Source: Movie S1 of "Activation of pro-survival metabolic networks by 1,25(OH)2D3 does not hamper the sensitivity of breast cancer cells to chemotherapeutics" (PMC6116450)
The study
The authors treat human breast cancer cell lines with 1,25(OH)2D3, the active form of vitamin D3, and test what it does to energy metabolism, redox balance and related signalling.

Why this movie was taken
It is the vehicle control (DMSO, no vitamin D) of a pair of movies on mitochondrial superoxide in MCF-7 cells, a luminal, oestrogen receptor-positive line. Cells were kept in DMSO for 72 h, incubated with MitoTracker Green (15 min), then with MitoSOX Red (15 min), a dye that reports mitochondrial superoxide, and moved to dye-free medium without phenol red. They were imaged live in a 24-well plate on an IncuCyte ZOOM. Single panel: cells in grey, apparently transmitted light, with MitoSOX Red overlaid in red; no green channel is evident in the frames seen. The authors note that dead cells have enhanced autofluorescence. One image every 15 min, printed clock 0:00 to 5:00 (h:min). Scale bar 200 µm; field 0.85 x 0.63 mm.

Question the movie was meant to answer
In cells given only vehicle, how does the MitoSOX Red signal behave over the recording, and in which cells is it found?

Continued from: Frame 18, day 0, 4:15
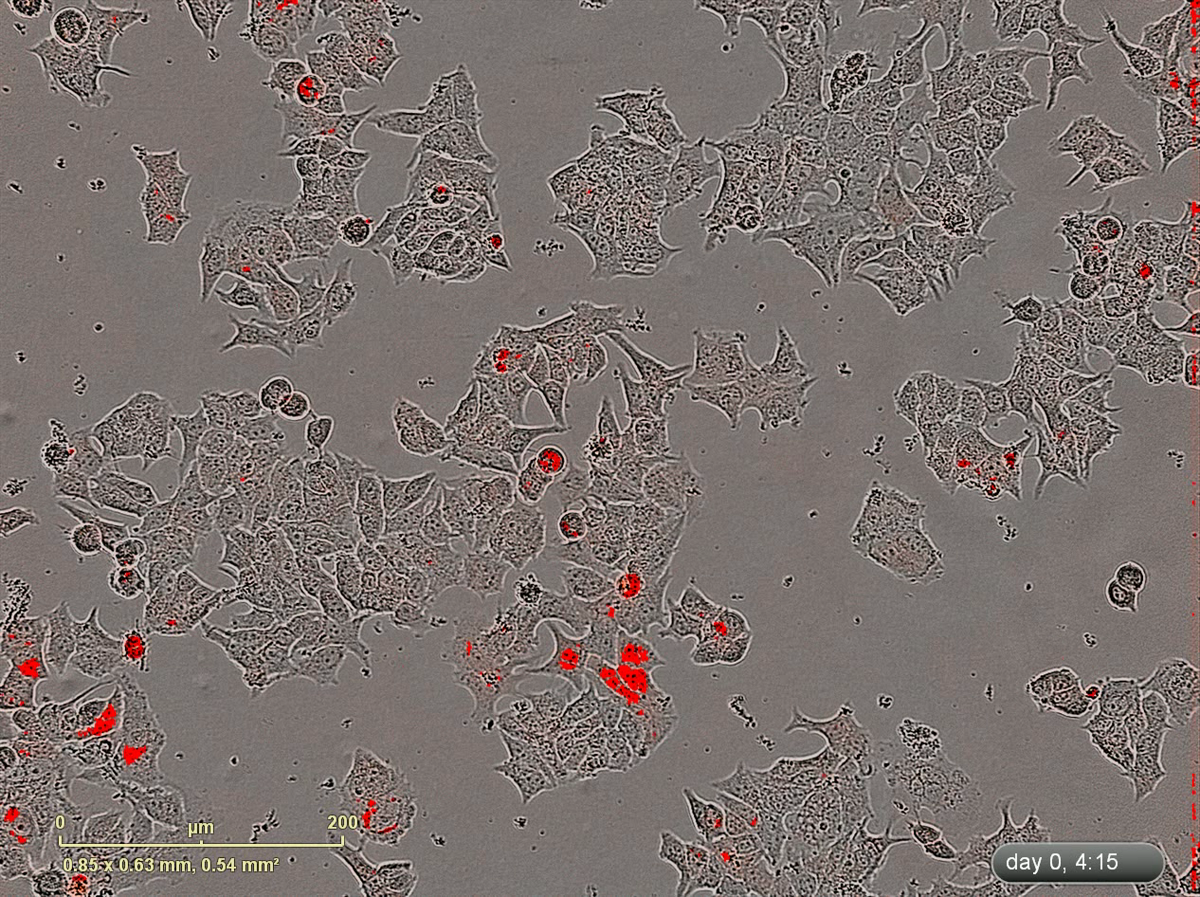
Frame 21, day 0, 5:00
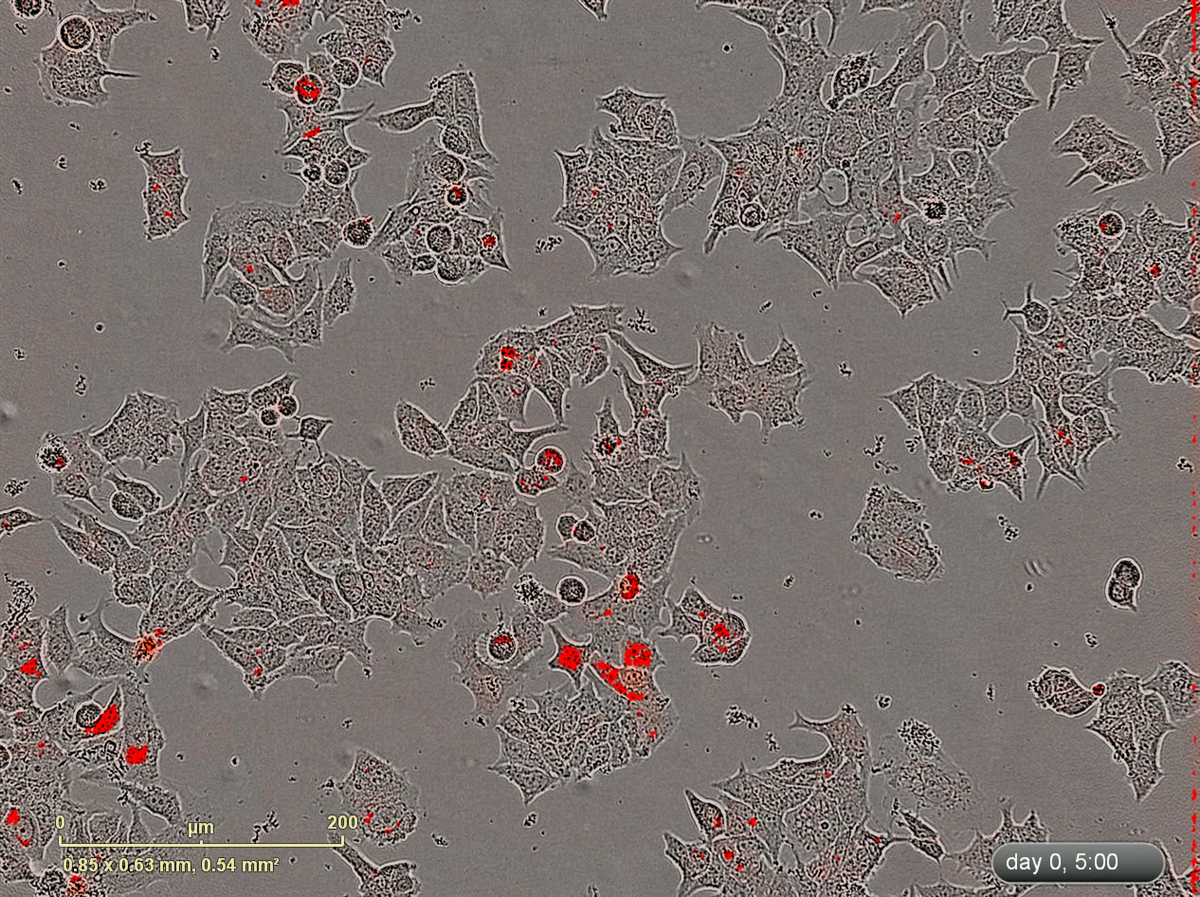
The vehicle culture ends with cells still dividing and MitoSOX signal confined to a minority; labelled area and patch number no longer climb. On the right of the central island, the round cell that had gathered patches loses them by 4:45, then cleaves by 5:00 into two daughters, dark but for a small patch where they meet. Beside the left arm, the round cell that stayed undivided when its partner cleaved at 2:00 now divides too, after more than three hours rounded with only specks of label. Another cell rounds up almost unlabelled, whereas a hazy spread cell to its lower left rounds up by 5:00 with patches inside. Rounding therefore does not reliably reveal dye, weakening my gathering explanation; mitochondrial dispersal or focus could explain the loss. The labelled daughter at the island's left edge flattens back into the sheet and falls below threshold.

The compact cell topping the lower-left island neither cleaves nor re-spreads. It becomes a ragged, angular body with label diffused throughout, so death, with failing membranes, remains the likelier reading.

The flank cells stay labelled, though one again shows haze instead of a solid patch, as it did briefly at 4:00. Most spread cells remain dark, perhaps reflecting differences in superoxide, potential or dye loading.

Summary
MCF-7 cells grow as cohesive epithelial islands whose respiration maintains mitochondrial potential and leaks some superoxide. MitoSOX accumulates with that potential and fluoresces once oxidised, more strongly when bound to nucleic acid (PMC6278870), so its signal combines oxidation, uptake, retention and location. At 0:00 signal was limited to a few compact spots. From about 0:30 to 1:00 it appeared in scattered spread cells, and by 2:00 patches along the outer flank of the central island's lower half had merged. Labelled area grew until about 3:30 and labelled patches became more numerous until about 4:15; both then changed little. Meanwhile the culture kept proliferating. Unlabelled cells rounded, cleaved and rejoined the sheet. Labelled cells divided too: one that rounded at 1:45 cleaved by 3:15, and one labelled by 3:15 formed two daughters by 4:15, both falling below threshold as they flattened. Some apparent deaths were blebbing daughters, but probable deaths remain: two compact, strongly labelled bodies that never divided, and a ragged dark body in the central island unlabelled through 5:00. Most cells remained attached and undetectably labelled.

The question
In vehicle alone, detectable MitoSOX signal rises from nearly absent to patchy over about four hours, then roughly plateaus with cell-to-cell turnover (compare 0:00, 1:00, 2:00, 3:30, 4:15 and 5:00). It occurs in a minority: attached, spread cells, often in local groups; some rounded or dividing cells; and a few compact bodies that may be dying. It is therefore not restricted to dead cells, and many round cells and at least one probable dead cell lack it. The movie answers location and qualitative time course clearly, but superoxide only partly. Thresholding, possible saturation, focus, dye loading and autofluorescence limit that reading. In the paired treated movie the labelled area starts higher and reaches about three times this one, but one field of each cannot establish a vitamin D effect.

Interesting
First, strongly labelled cells cluster along the central island's outer flank (2:00 to 5:00). They could be related cells sharing a metabolic state, or share local conditions or dye access. The cluster is clear, its cause unknown. Lineage tracking with a potential dye and a genetically encoded redox sensor would help.

Second, two adjoining central-island cells round up together by 1:45 with unequal label. The weakly labelled one cleaves by 2:30 and its daughters re-spread, while the bright one loosens briefly, rounds again and is still undivided at 5:00. Oxidative delay of mitosis, or damage, is possible, but another labelled cell divided within about 1.5 hours of rounding, and a nearly unlabelled one took over three. Confidence is low; tracking many mitoses with and without a mitochondrial antioxidant would test this.

Third, signal in rounded cells can appear, vanish and return within 15 to 30 minutes (uppermost central island, 3:00 to 4:00). A spread neighbour changes in step and a distant cell shares the 3:15 dip, so focus or detection is much likelier than oscillating superoxide. Z-stacks and a volume dye, with HPLC of the superoxide-specific 2-hydroxy product in synchronised mitotic cells, could separate these.

